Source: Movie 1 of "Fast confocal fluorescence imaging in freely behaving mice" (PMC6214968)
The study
The authors build a fiberscope, an image guide with a miniature GRIN-lens objective fixed to the skull, that joins a multipoint-scanning confocal microscope to the brain of a mouse, and use it to image small blood vessels in the cortex under anaesthesia and during free behaviour.

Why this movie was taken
It is the example recording from an awake mouse free to move in its cage (8-week-old male C57BL/6JRj, cranial window over the cortex, dura intact). Rhodamine dextran injected into the bloodstream makes the vessel contents bright; red blood cells are not labelled by it. Single grey-scale panel: a differential confocal image, in which a scaled widefield image taken at the same time is subtracted to remove out-of-focus light. The circular field is that of the probe, about 230 µm across. Exposure 5 ms per image, pinhole size 6 µm, pinhole density 0.04; playback 40 Hz. The file has 1000 frames but only about 500 are distinct, so some are repeats. No clock or scale bar; imaging depth, and whether movement was corrected, are not stated.

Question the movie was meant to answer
What can be seen in and around cortical microvessels at this speed in an unrestrained mouse, and how steady is the view?

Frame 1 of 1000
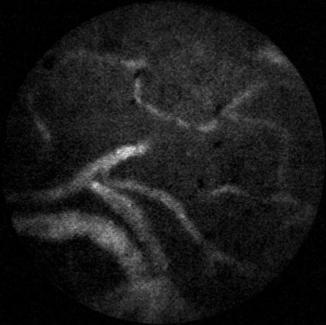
The cortical microcirculation fills this view: larger vessels that deliver or drain blood, and capillaries, where oxygen and nutrients cross the endothelium into the surrounding neurons and glia. Rhodamine dextran marks the plasma, and because it is a large molecule, an intact blood-brain barrier should hold it in the lumen. Red blood cells exclude it, so in a capillary, where they are known to squeeze through in single file, each should pass as a dark gap in the plasma column. In an awake mouse, flow can vary with neural activity, arousal and vessel tone, while the brain itself may shift with movement; the recording tests whether flow can be seen through that motion.

At this moment the vessels are well filled, and the dark parenchyma shows no obvious leak. The widest vessel, roughly 17 µm across, curves beside narrower ones about 6 to 8 µm wide, some of which appear to meet at a fork; nothing here yet separates arteriole from venule. A winding capillary, about 4 µm wide, is broken into bright segments. Its gaps could be red cells between stretches of plasma, or fixed places where the vessel leaves the focal plane or something covers it; only their behaviour over time can tell. Flow and its direction cannot be read from one frame.

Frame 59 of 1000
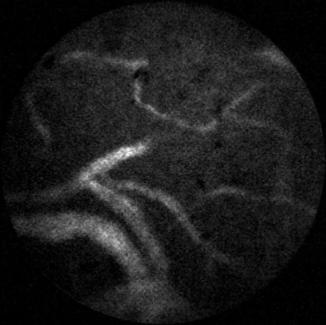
Blood is flowing, and its direction can be read: patterns of cells and plasma move along several vessels from one distinct image to the next. In the short capillary arc, dark gaps travel toward the far edge of the field, about 6 µm per image, as expected of red cells carried through the plasma. In the widest vessel, cell-rich and plasma-rich stretches run along the curve toward the deeper vessel at about 5 µm per image, and dextran brightens along it as more plasma-rich blood passes. The middle branch carries its pattern away from the fork, about 15 µm per image.

The winding capillary differs. Its two dim spots in the lower bend stay where they are in every image, so they are fixed, perhaps a narrowing, a dip in depth or something blocking the light, rather than passing cells. The break at the sharp upper bend is fixed too. No gaps are seen travelling through this vessel, although the dimmer arc shows them clearly, so its cells probably move very slowly or are few.

The vessels show no clear dilation or constriction, and the brain barely shifts sideways.

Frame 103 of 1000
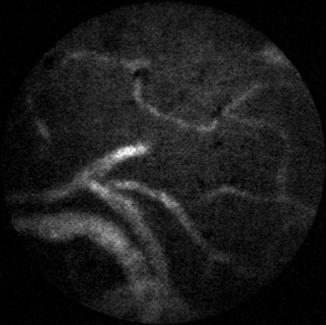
Flow continues and quickens in the widest vessel, where the blood's pattern now advances about 6 to 7 µm between successive distinct images, and in the middle branch, where it advances nearly 19 µm. The capillary arc holds near 5 µm per image, so the change is not shared by every vessel and is unlikely to be a timing effect. Measured vessel widths stay steady, so the speed probably follows a change in driving pressure or in resistance outside this view.

In the vessel that enters the fork from the near edge, the pattern moves toward the fork and then appears in the upper vessel one image later. That vessel is therefore the supply, and the upper vessel carries its blood onward. The outer branch receives part of the same pattern, and the brighter stretches in it are plasma-rich blood passing, probably between groups of red cells. Because one vessel divides here, this side of the network is probably arteriolar.

The upper vessel's far end stays bright throughout, so that brightness is mainly fixed, perhaps where the vessel turns in depth. The winding capillary keeps its fixed dim spots and shows no travelling gap. No leak is evident.

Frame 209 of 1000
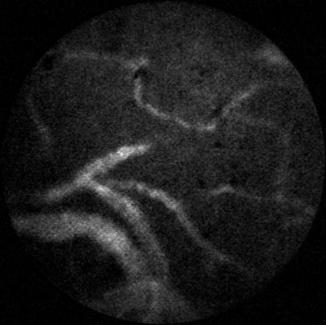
Blood supply through the fork and drainage past it can now be told apart by where their patterns go. The upper vessel hands its mix of cells and plasma to the outer branch within one image, so these two share a lumen. The middle branch carries a pattern of its own away from the fork, about 18 µm per image, which matches the supply vessel only weakly. The dextran bridge between them is therefore poor evidence of a junction; the middle branch more likely starts at a different depth beneath the fork.

The widest vessel moves its blood about 8 µm per image toward the deeper vessel, faster than at the start, and the capillary arc about 6 µm. On the opposite side, red-cell gaps run through both edge capillaries: away from the dark bend in one, and toward the larger vessels in the other. Their brief dimming by the end therefore probably includes passing cells.

The far loop weakens by only a few percent, so any depth shift is small. The winding capillary holds its fixed dim spots, no vessel changes calibre, and no dextran accumulates in the parenchyma.

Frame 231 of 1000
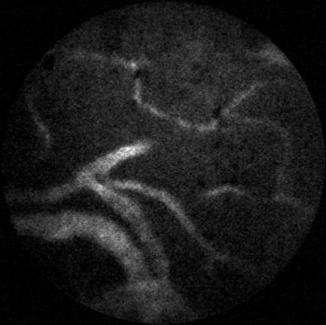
One plasma-poor stretch passes through the supply side of the network, and its path shows the direction of flow. Dextran signal drops by about a quarter in the vessel entering the fork at frame 211, in the near part of the upper vessel at 213 and at its far end at 215, then recovers. The outer branch dims in turn along its length at 213 and 215. The middle branch beside them barely changes. A focus shift would be expected to dim neighbours together, so this is most likely a dense group of red cells displacing plasma as it is carried in toward the fork and split between the upper vessel and the outer branch.

The speed is high: the stretch crosses the upper vessel at roughly 25 µm per distinct image, several times faster than blood in the wider vessel below, which moves about 7 µm. Fast flow in a narrow, dividing vessel and slow flow in a wide one fit an arteriole beside a venule, although neither is labelled as such.

The capillary arc and the edge capillaries keep passing red cells. The winding capillary's dim spots stay fixed. No vessel clearly dilates or leaks.

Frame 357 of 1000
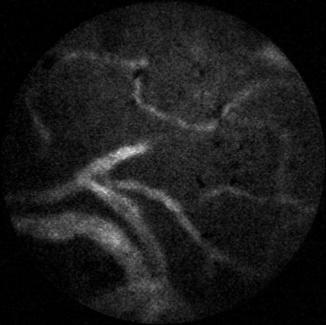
Red cells pass through the capillary arc in groups, and two long gaps make this clear. Around frames 295 to 315 and again around 325 to 347, a dark stretch enters the inner end of the arc and travels to the far edge, about 7 µm per distinct image. The second is roughly 20 µm long, several red cells end to end, though a white cell followed by red cells could look similar. The arc's faint link to the far-edge capillary breaks and rejoins as they pass, so the two are one continuous vessel.

The winding capillary does not share this traffic. Its two dim spots remain dimmer than the stretches beside them in every image, and what small brightness changes it shows persist from image to image instead of moving along. Its plasma column is therefore nearly still, or carries few cells.

The supply vessel still leads the upper vessel by one image, and the outer branch's beading is moving blood from the same source. The middle branch's pattern still runs away from the fork independently of it. Vessels show no sustained calibre change or leak.

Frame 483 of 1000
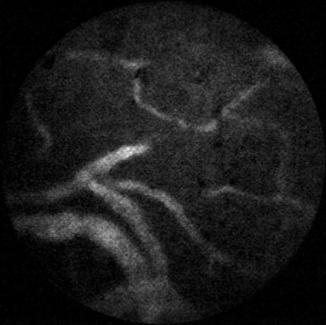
Blood speeds differ sharply between vessels of steady calibre. The widest vessel now carries its pattern about 8.6 µm per distinct image, well above its pace at the start, and its pace swings up and down regularly, about once every 12 images. The brain's tiny sideways movement has the same rhythm, so a body rhythm, heartbeat or breathing, probably drives both; without a clock they cannot be told apart. The other vessels vary much less with it, so uneven image timing does not explain it.

Plasma-rich and cell-rich bands keep running round the curve of this vessel, and the faint dark band there at the end is no stronger than its usual fluctuation. In the middle branch, the brightest plasma shifts because its pattern is carried from the fork toward the deeper vessel, about 18 µm per image.

The gap in the winding capillary's lower bend has been present in every image, so a passing cell is unlikely. A faint side path leaves near this bend toward the far loop; no travelling gaps appear in the loop either. No leak is evident.

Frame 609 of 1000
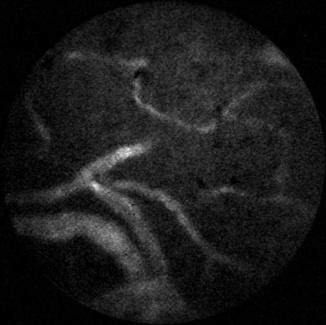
Flow in the widest vessel reaches about 9 µm per distinct image, nearly twice its pace at the start, while its width stays the same. Blood carried faster through an unchanged calibre means more volume flow here, so the change probably comes from pressure or resistance elsewhere. In other studies, red cells in cortical capillaries of awake mice travel from 0.11 to 3.63 mm/s, averaging 0.71 mm/s (PMC6636997). With images at least 5 ms apart, the roughly 6 µm step of the cells in the arc here means at most about 1.3 mm/s, within that range.

The supply vessel, upper vessel and outer branch still repeat one another's pattern in order. The middle branch brightens and evens out as its own pattern passes, and the bright spot near its origin waxes and wanes with that moving blood.

The capillary continuing from the winding bend dims near frame 600, and so does one edge capillary. A slight depth shift could dim both, though cells pass in the edge capillary anyway. The winding capillary's two dim spots are still in place. No leak is evident.

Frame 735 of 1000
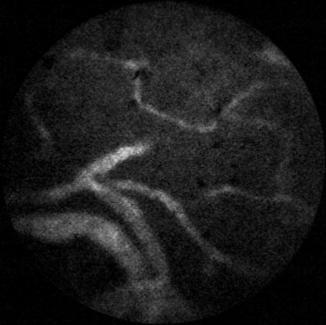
The winding capillary changes at last: the dim spot midway along its lower bend partly fills, slowly, over scores of images, while the second spot beside it hardly changes. A passing red cell would clear within a few images, so this is a slow change, perhaps a slow or lodged cell moving on, or a slight shift in depth. In the capillary that continues from the bend, a faint dark patch sits in almost one place and edges outward by only a few micrometres. Content that creeps in both vessels supports their being one slow channel, with the join under the dark spot between them.

The neighbours keep their pace: about 6 µm per distinct image in the arc, 9 in the widest vessel and 18 in the middle branch. The edge capillary beyond the sharp bend also carries moving gaps, so blood must reach it by another route than the nearly still winding vessel.

Near frame 635 another plasma-poor stretch enters by the supply vessel, then dims the upper vessel and afterwards the outer branch, while the middle branch does not follow. No dilation or leak is evident.

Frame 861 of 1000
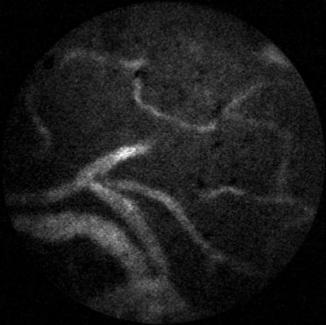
A long plasma-poor stretch runs down the middle branch, the clearest single passage there. Its front leaves the fork end at about frame 733 and reaches the far end, near the deeper vessel, about ten frames later, dimming the dextran by roughly 15 percent before the signal recovers. The upper vessel and outer branch do not dim with it, which again argues that the middle branch is fed separately from them. More red cells per volume of blood would look like this; a focus change would not travel.

The capillary continuing from the winding bend holds its dark patch, which now creeps outward a few micrometres over about sixty images, while red cells in the arc cover about 8 µm between successive images. Something in that capillary is therefore moving hundreds of times more slowly than its neighbour's blood: perhaps a lodged cell or cell cluster. The winding bend's midway dim spot stays partly filled.

The edge capillaries brighten again as the mix of cells and plasma in them shifts. In other studies arterioles dilate after local neural activity; no such widening appears here, even in the probable arteriole. No leak is evident.

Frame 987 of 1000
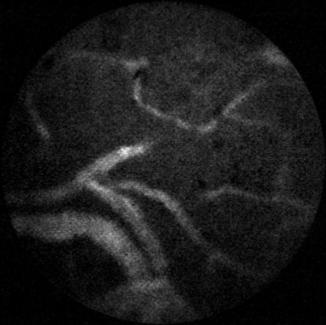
The network now shows fast and nearly still blood side by side. In the capillary continuing from the winding bend, the dark patch deepens and keeps creeping outward, about 5 µm over some sixty images, while the vessels' paths hold. Red cells in the arc move that far or more between two successive images. Slow content with no travelling gaps on either side fits a partial stall, in which a cell or clump nearly blocks the lumen, although a plasma-filled capillary with hardly any cells could look similar. The winding capillary's midway dim spot remains partly filled and is no more a passing cell than before.

Elsewhere flow is steady: about 8 µm per image in the widest vessel, 18 in the middle branch and near 30 in the upper vessel, which remains brightest near its far end, where shape or depth probably sets its brightness. Patterns leaving the widest vessel appear in the deeper vessel two or three images later, so it probably drains there; for the middle branch the match is weaker.

The view stays steady sideways. No dilation or leak appears.

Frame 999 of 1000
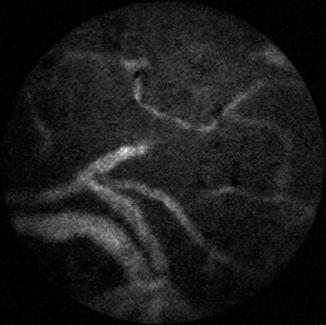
Flow holds to the end with no sign of a late change. Blood in the widest vessel still advances about 8 µm per distinct image toward the deeper vessel, the middle branch about 20 µm away from the fork, and the arc about 6 µm toward the far edge. A red-cell gap is crossing the arc in the last images, which accounts for its fading better than a loss of perfusion or focus. The edge capillaries on the opposite side also carry moving gaps, so their dimming is probably the same thing.

The winding capillary keeps both dim spots in its lower bend, each still darker than the plasma beside it, and the dark patch in the capillary that continues from it stays close to where it was. Even over these few images, in which the arc's blood moves tens of micrometres, that channel shows no clear travel.

The upper vessel's far end stays brightest, and no dilation or leak appears.

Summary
Plasma carrying rhodamine dextran fills a small cortical network: a vessel about 17 µm wide, branches of 6 to 8 µm, and capillaries near 4 µm. Red cells exclude the dextran, and their gaps and groups can be followed. I give distances per distinct image because real elapsed time is uncertain.

Blood enters by a vessel from the near edge, reaches the fork and runs into the upper vessel, near 30 µm per image, and the outer branch. Plasma-poor stretches at frames 211 to 215 and 635 to 643 show this order. The middle branch carries a separate pattern away from the fork, about 18 µm per image, seen best at 733 to 745. The widest vessel moves blood toward the deeper vessel, speeding up from about 5 µm per image at the start to about 9 µm by the middle. In the capillary arc, red-cell gaps travel 5 to 8 µm per image; a long one passes at 325 to 347.

The winding capillary is the exception. Its dim spots stay in place, one filling partly after about frame 650, and a dark patch in the capillary continuing from it creeps only about 10 µm over the last third. Calibres hold, and no leak into the parenchyma is visible.

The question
The movie answers this well. Passing red cells, plasma-poor stretches, flow direction and relative speed can all be read in an unrestrained mouse by comparing successive images. The probable supply divides and is fast, the widest vessel is slow, which fits an arteriole beside a venule. Since images are at least 5 ms apart, the arc's red cells move at most about 1.3 mm/s, compatible with 0.11 to 3.63 mm/s in awake mouse cortex (PMC6636997); true speeds need the image interval.

The view shifts sideways by less than 0.5 µm. Evidence for depth shifts is weak: brightness varies a few percent, and much of the fading in the arc and edge capillaries is passing cells. The animal's behaviour is not shown and motion correction is not stated, so the steadiness cannot be credited to the implant alone.

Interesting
The winding capillary and its continuation show no travelling gaps while the dimmer arc does. This could be a partial stall, by a red-cell clump or a white cell, or a capillary receiving plasma with few cells. I am fairly sure of the contrast, less of the cause. Labelled red cells and leukocytes with line scans would separate these.

Flow in the widest vessel swings by about a quarter roughly every 12 images, in step with a tiny sideways movement of the brain. If this were the heartbeat, near 568 per minute in conscious mice (PMC8558381), images would be about 9 ms apart and the arc's cells would move near 0.7 mm/s; if it were breathing, they would be slower. Recording the ECG and breathing with image times would decide.

The middle branch touches the fork in the image but does not repeat the supply vessel's pattern, so it probably lies at another depth, although uneven division of red cells at a true junction could also weaken the match. Confidence is moderate. A depth stack would test it.

